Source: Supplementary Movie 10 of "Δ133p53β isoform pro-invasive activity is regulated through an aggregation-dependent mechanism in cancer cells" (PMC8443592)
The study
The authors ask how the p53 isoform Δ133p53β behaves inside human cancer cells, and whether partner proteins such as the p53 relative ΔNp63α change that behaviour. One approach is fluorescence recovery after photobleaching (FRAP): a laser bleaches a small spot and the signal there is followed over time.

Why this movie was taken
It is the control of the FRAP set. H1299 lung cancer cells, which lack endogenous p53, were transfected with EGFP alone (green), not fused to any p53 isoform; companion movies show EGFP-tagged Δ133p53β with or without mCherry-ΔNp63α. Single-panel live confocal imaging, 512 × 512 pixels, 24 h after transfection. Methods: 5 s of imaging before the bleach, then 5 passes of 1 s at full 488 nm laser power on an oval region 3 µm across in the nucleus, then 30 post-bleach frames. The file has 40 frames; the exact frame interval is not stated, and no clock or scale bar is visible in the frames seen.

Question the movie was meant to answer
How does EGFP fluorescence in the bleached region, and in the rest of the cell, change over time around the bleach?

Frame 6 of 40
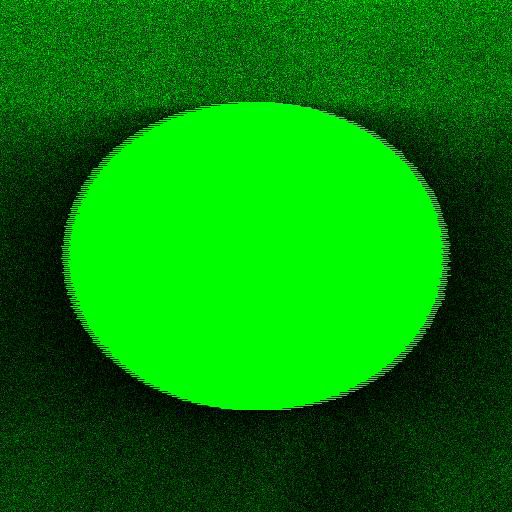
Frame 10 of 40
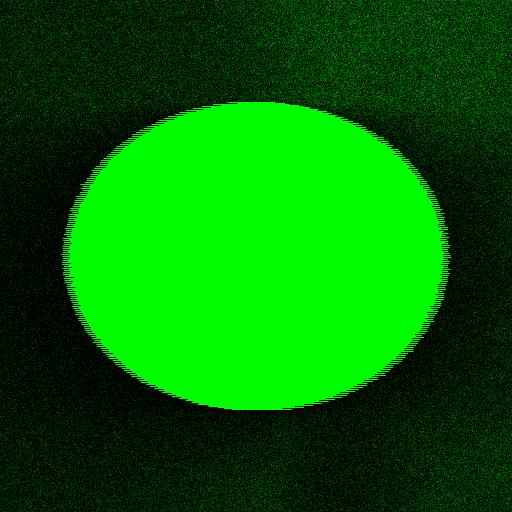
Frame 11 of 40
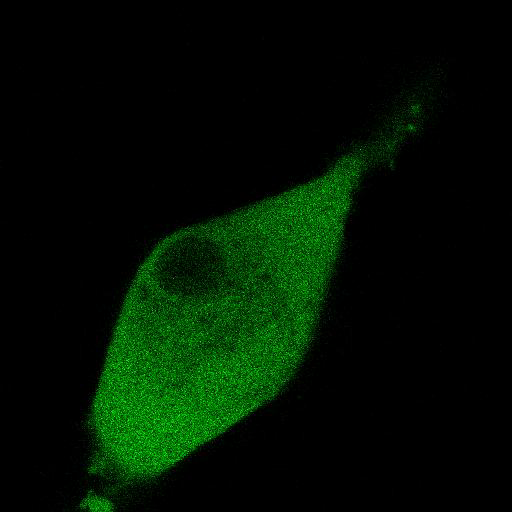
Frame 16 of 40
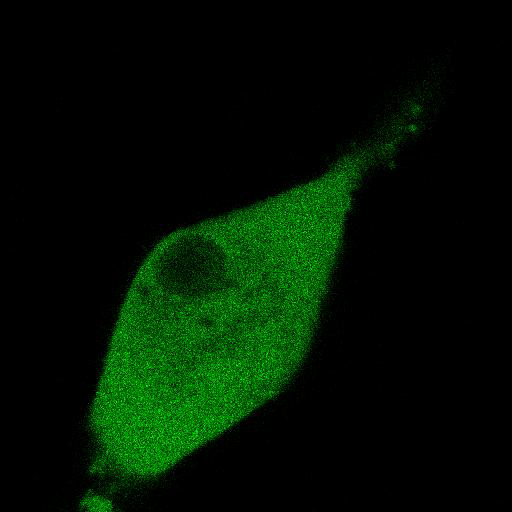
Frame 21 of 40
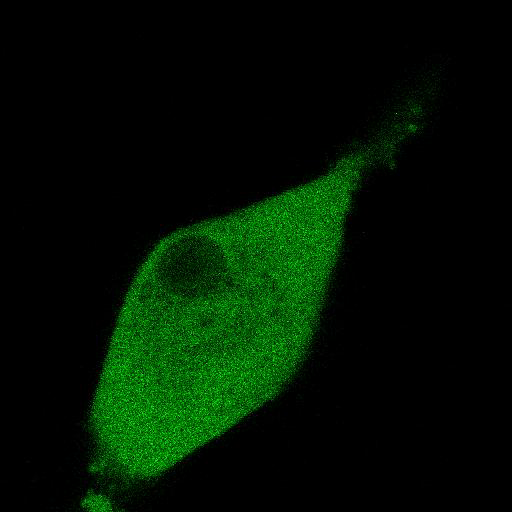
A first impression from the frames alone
The cytoplasmic average rises after the bleach although mixing alone should conserve it. The notes record a rise from about 80% to about 86-87% of the pre-bleach level, then a flat average. Exchange within the imaged section moves signal around without adding any, and the compartment gains at the same time, so it is not the source. The lower end slips slightly in this window, which argues against a simple whole-field recovery of detector gain. Unbleached EGFP may flow in from other planes. Alternatively, some EGFP may have been in a reversible dark state and recovered without moving; reversible photobleaching of GFPs is known from other work. The second case would make part of this FRAP recovery photochemical.

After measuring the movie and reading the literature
Bleached cell brightens again after laser bleach
In one filmed cell, the green protein signal in the imaged slice rises from 79% to 86% of its starting level within a few seconds of a laser bleach; protein arriving from unseen parts of the cell and bleached molecules switching back on are both known possible causes, and this movie cannot separate them.

The cause of this rise cannot be decided from the movie. The tests that would decide it are a fixed-cell control, a fast z-stack and a bleach-power series, and none is available. What follows rests on one EGFP cell.

A spot in a round compartment, named as nucleus by the Methods, was bleached for five one-second passes. When normal imaging resumes, the compartment is at 28% of its earlier brightness and the surrounding cytoplasm has dimmed too, most strongly nearby.

The observation is correct. The cytoplasmic average climbs from 79.2% to 86.5% with a time constant of about 3 frames, then stays flat. Plateau scatter is 0.2% and mask choice does not matter. The bleached compartment gains too. The lower end and upper process lose signal, but far too little to pay for the gain. A bright blob at the frame edge is steady, so the detector did not simply regain sensitivity. Texture and outline show no focus jump.

Diffusion within the visible section cannot produce the rise. Two known sources could: unbleached protein from cell volume outside the section, and EGFP returning from a reversible dark state. Fits with either are about equal, and both together fit best. A simulated cell with a broad hidden base plus 16% dark state reaches the right size by 10 frames, but none of the simulated cells starts as fast as the real one, which counts against my reading.

The companion movies are mixed. The dilute pool of movie 11 repeats the rise more slowly, and four of five zones regain a similar third of their loss, which favours photochemistry. In movie 12 the nucleus regains only about 8% of its loss. In movie 11 the fully bleached immobile aggregate regains almost nothing; of two weakly bleached aggregates one does not rise and one may (+0.036+-0.022), so neither is decisive. Published whole-nucleus bleaches of GFP-histone recover 6.5-16%, which would supply 1.4-3.3 of the 7.4 percentage points here. The fast nuclear component, about 10% of its loss, lies in that range, though out-of-focus cytoplasm could also produce it.

I put about 50% on hidden cell volume as the main source and 40% on dark-state return. The source paper shows the brightening in Fig. 6e without comment and mentions neither effect in the passages read. Both are known FRAP problems. The lesson is modest: early recovery in such curves should not be read as mobility alone.

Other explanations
1. Reversible dark state as main source (about 0.4). FOR: 2D fit with 36% of the loss reversible, tau 2.9, is as good as the reservoir fit (chi2/n 5.4 vs 5.7); both together fit best (2.7). The nuclear disc has a fast component of about 10% of its loss, similar from rim to centre, fitted slightly better by dark state than by out-of-focus cytoplasm (chi2 29.7 vs 42.8, two more parameters). In movie 11, 4 of 5 distance zones regain a similar 34-37% of their loss without ending level, as a local process would; the outermost regains about 7% (arithmetic on). Movie 12 loses 7% over 5 pre-bleach frames and then is nearly flat, as a switching equilibrium might. AGAINST: published whole-nucleus H2B-GFP bleaches recover 6.5-16%, which would give 0.014-0.033 of the 0.074; movie 12 nucleus regains about 8% of its loss; tau differs between movies. A compact toy cell with 34% dark state gains only +0.020. The immobile-aggregate control in movie 11 is MIXED: fully bleached aggregate +0.015+-0.016 (1 of 1 essentially none); weakly bleached aggregate 3 -0.010+-0.029, or +0.012+-0.053 in unclipped pixels; aggregate 5 +0.036+-0.022, i.e. all of its small loss. An injected 34% regain gives +0.044+-0.026, so neither weak aggregate decides. Large, unbleached saturated aggregates creep up to 1.04-1.05, unexplained. The dark fraction grows at lower dose, so the published cap may not bind transiting EGFP.
2. Focus change or delay on returning from zoom (about 0.07): no texture or edge jump; the true interval is unknown.
3. Gain or laser recovery (about 0.03): blob and lower end do not rise.

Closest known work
Nearest: PMC4169462 (opened): GFP photoswitching creates false fast FRAP recovery; whole-nucleus H2B-GFP bleaches recover 6.5-16%, more at lower power; uneven frame spacing dims the first post-bleach image. Same: fast apparent recovery after a strong bleach. Differs: immobile histone, no transport.
PMC5910415, PyFRAP (opened passages): geometry and molecules moving in and out of the imaging plane alter FRAP intensities; 3D simulation corrects. Differs: embryos and in vitro samples.
PMC5780497 (opened passages): GFP FLIP with 2D diffusion and nuclear permeability; same slow nuclear entry, this rise not seen in the passages read.
Mueller 2012 (PMC3318116) was not open; Sinnecker 2005 is known only through PMC4169462.
Left as new: only the size of the effect in this one cell.

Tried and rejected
2D diffusion without a source (chi2/n 178) and thickness weighting inside the section (7.6, implausible range). An earlier fit capped the diffusion rate too low, replaced by a check. Compact 3D cells, with and without dark state, and basal-sheet cells: none reproduces the fast start. Gain change, drift, duplicates, mask threshold and focus jump. Bright aggregates as gain standards in movie 11: about 40% of their pixels are saturated. The first draft's claim that a weakly bleached aggregate rejects 34% regain at P about 0.02 is withdrawn: it used a slightly different measurement, and clipping makes it weaker. No fitted model describes all zones within error.

